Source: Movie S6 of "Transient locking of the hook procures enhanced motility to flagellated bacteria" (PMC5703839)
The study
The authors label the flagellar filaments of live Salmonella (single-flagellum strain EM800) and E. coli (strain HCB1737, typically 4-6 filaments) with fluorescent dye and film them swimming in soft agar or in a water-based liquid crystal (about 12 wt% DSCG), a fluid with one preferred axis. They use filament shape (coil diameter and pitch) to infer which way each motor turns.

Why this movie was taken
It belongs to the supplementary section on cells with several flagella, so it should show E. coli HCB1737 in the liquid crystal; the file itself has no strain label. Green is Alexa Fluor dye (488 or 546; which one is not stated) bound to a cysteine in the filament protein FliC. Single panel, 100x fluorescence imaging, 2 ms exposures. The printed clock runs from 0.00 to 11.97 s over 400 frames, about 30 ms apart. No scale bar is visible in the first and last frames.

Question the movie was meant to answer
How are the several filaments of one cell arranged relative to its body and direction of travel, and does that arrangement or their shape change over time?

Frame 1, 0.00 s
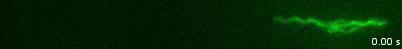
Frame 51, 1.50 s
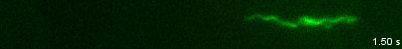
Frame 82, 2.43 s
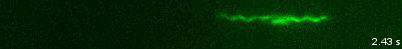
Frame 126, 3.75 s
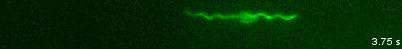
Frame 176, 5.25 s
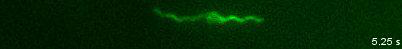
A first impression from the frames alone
Swimming becomes more than twice as fast once the front strand is gone, with about twice the advance per bundle turn. Seen: the rear end advances at a long-term average of roughly one fifth of the original assembly length per second up to 10.44 s, and about 2.4 times that after 10.77 s. The notes measure an advance of about one eighth of a ripple length per ripple cycle before the fold and one quarter after it, so faster motors alone do not explain the gain. Inference: both filament groups may turn counterclockwise and push toward the body, a tug-of-war in which the cell moves toward the weaker group. The folded filament is still carried along, so simple loss of drag should give less than this, unless the filament now adds thrust.

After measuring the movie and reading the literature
One bacterium speeds up as front filament folds
In one filmed E. coli cell, swimming became about twice as fast, and the distance covered per turn of the rear filaments also about doubled, after a filament at its front folded back; the paper already reports the speed-up and says such front filaments only slow the cell.

A multi-flagellated E. coli cell swims along the axis of a liquid crystal with one filament ahead of it and the others trailing. At about 10.5 s the front filament folds back. The first reader reported that speed more than doubles and that advance per bundle turn doubles. Both are there on average, in one cell and one fold, with 1.2 s of swimming afterwards.

Rear-edge speed goes from 23.5 to 51.8 px/s, outside every equally long earlier window. It is not steady: 64 px/s, then 40 px/s, which is 1.7 times the mean and close to an earlier burst. Advance per rear turn goes from 0.115 to 0.249 of a ripple length. None of 7 non-overlapping 40-frame windows before the fold reaches the later value, whichever edge or unwrapping is used. Rear rate is about 12 Hz on both sides, so faster motors are not the main cause.

The cause is not tested. That would need faster imaging, more cells and a drag model for the nematic. The favoured reading is that front and rear filaments all turn counterclockwise and push toward the body, so the front one subtracts thrust. Ripples run outward on both sides when slow enough to follow. Loss of drag alone gives 1.33-1.74 over wide parameter ranges, below 2.2.

Several measurements pull the other way. Against the best earlier windows the gain is only 1.46-1.65, which drag loss could explain. Speed before the fold barely falls as the front rate rises, and a regression gave no negative front term. In frames 1-45 the rear pattern looks stationary while the cell advances, which is unresolved at 33 Hz. Lateral wobble is smaller after the fold. The crop was shifted after frame 360 by an unknown amount. S5A, with a non-turning front filament, shows no doubling, but that cell reverses, so it is only a loose contrast.

The source already contains the biology. Fig. S2 is made from this movie and gives 3.0 and 8 um/s; the text says front filaments oppose the movement, never pull and only slow the cell. Opposing bundles are also used to explain slow swimming in Helicobacter suis, and Campylobacter swims faster in viscous medium with its leading filament wrapped. What is left is one number from one cell, suggestive of active opposition but not proof.

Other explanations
1. Drag loss alone, front filament idle or freely turning. For: 1.33-1.74 (95%) covers the settled speed ratio of 1.7 and the gain over the best earlier windows (1.46-1.65). Against: below the mean ratio of 2.2, and the front ripples move in nearly every window. About 0.15.
2. Less wobble or tilt after the fold: lateral body swing sd mostly 1.6-2.8 px before (1.3 in frames 1-45), 0.8 px after. Likely contributor, about 0.1 as the main cause; not separable in 1 cell.
3. Faster or recruited motors: rear rate about 12 Hz before and after, and 8-9 Hz late while advance per turn stays high. About 0.03.
4. Front filament pulling before the fold: outward front ripples and the authors' statement are against; the near-zero rear pattern in frames 1-45 is a weak point in its favour. About 0.02.
5. Crop re-registration after frame 360: size and direction unmeasured. The authors' 8 um/s (about 62 px/s) is no lower than my value, so unlikely to account for the whole gain.
6. Local change in the liquid crystal or height in the chamber: cannot be excluded with n=1.

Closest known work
Nearest: PMC5703839 (source, opened): same cell, same gain, same opposing-filament reading. Left as new: only the advance-per-turn number for this one cell and its comparison with drag loss.
PMC6158295 Helicobacter suis (passages opened): slow modes explained by bundles thrusting in opposite directions, with a numerical model. Differs: polar tufts, broth and mucin.
PMC7332011 Campylobacter jejuni (passages opened): cells with the leading filament wrapped swim faster in viscous medium (44 against 30 um/s). Differs: wrapping, one filament per pole.
PMC7326100 E. coli delta-cheY (opened): filaments roll from one end to the other in normal form without motor switching. Differs: the jammed cell reverses; no speed ratio in the part read.

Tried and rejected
Body counter-roll as a sign of opposing torques: mostly 1.1-2.0 Hz before, but 1.8-3.6 Hz after depending on region, low prominence; unreliable. Regression on front and rear rates: no negative front term, and no intercept was fitted; by thirds of front rate, only a small fall in speed and no orderly trend in advance per turn. Background registration: too little texture. Assuming a 33.3 Hz alias for frames 1-45 gives an advance of 0.042, outside the range of all later 40-frame windows, so that stretch is unresolved. First ripple analysis failed on missing data and was replaced. Speed in 10.44-10.77 s discarded as rearrangement. Searches for DSCG swimming found nothing closer.

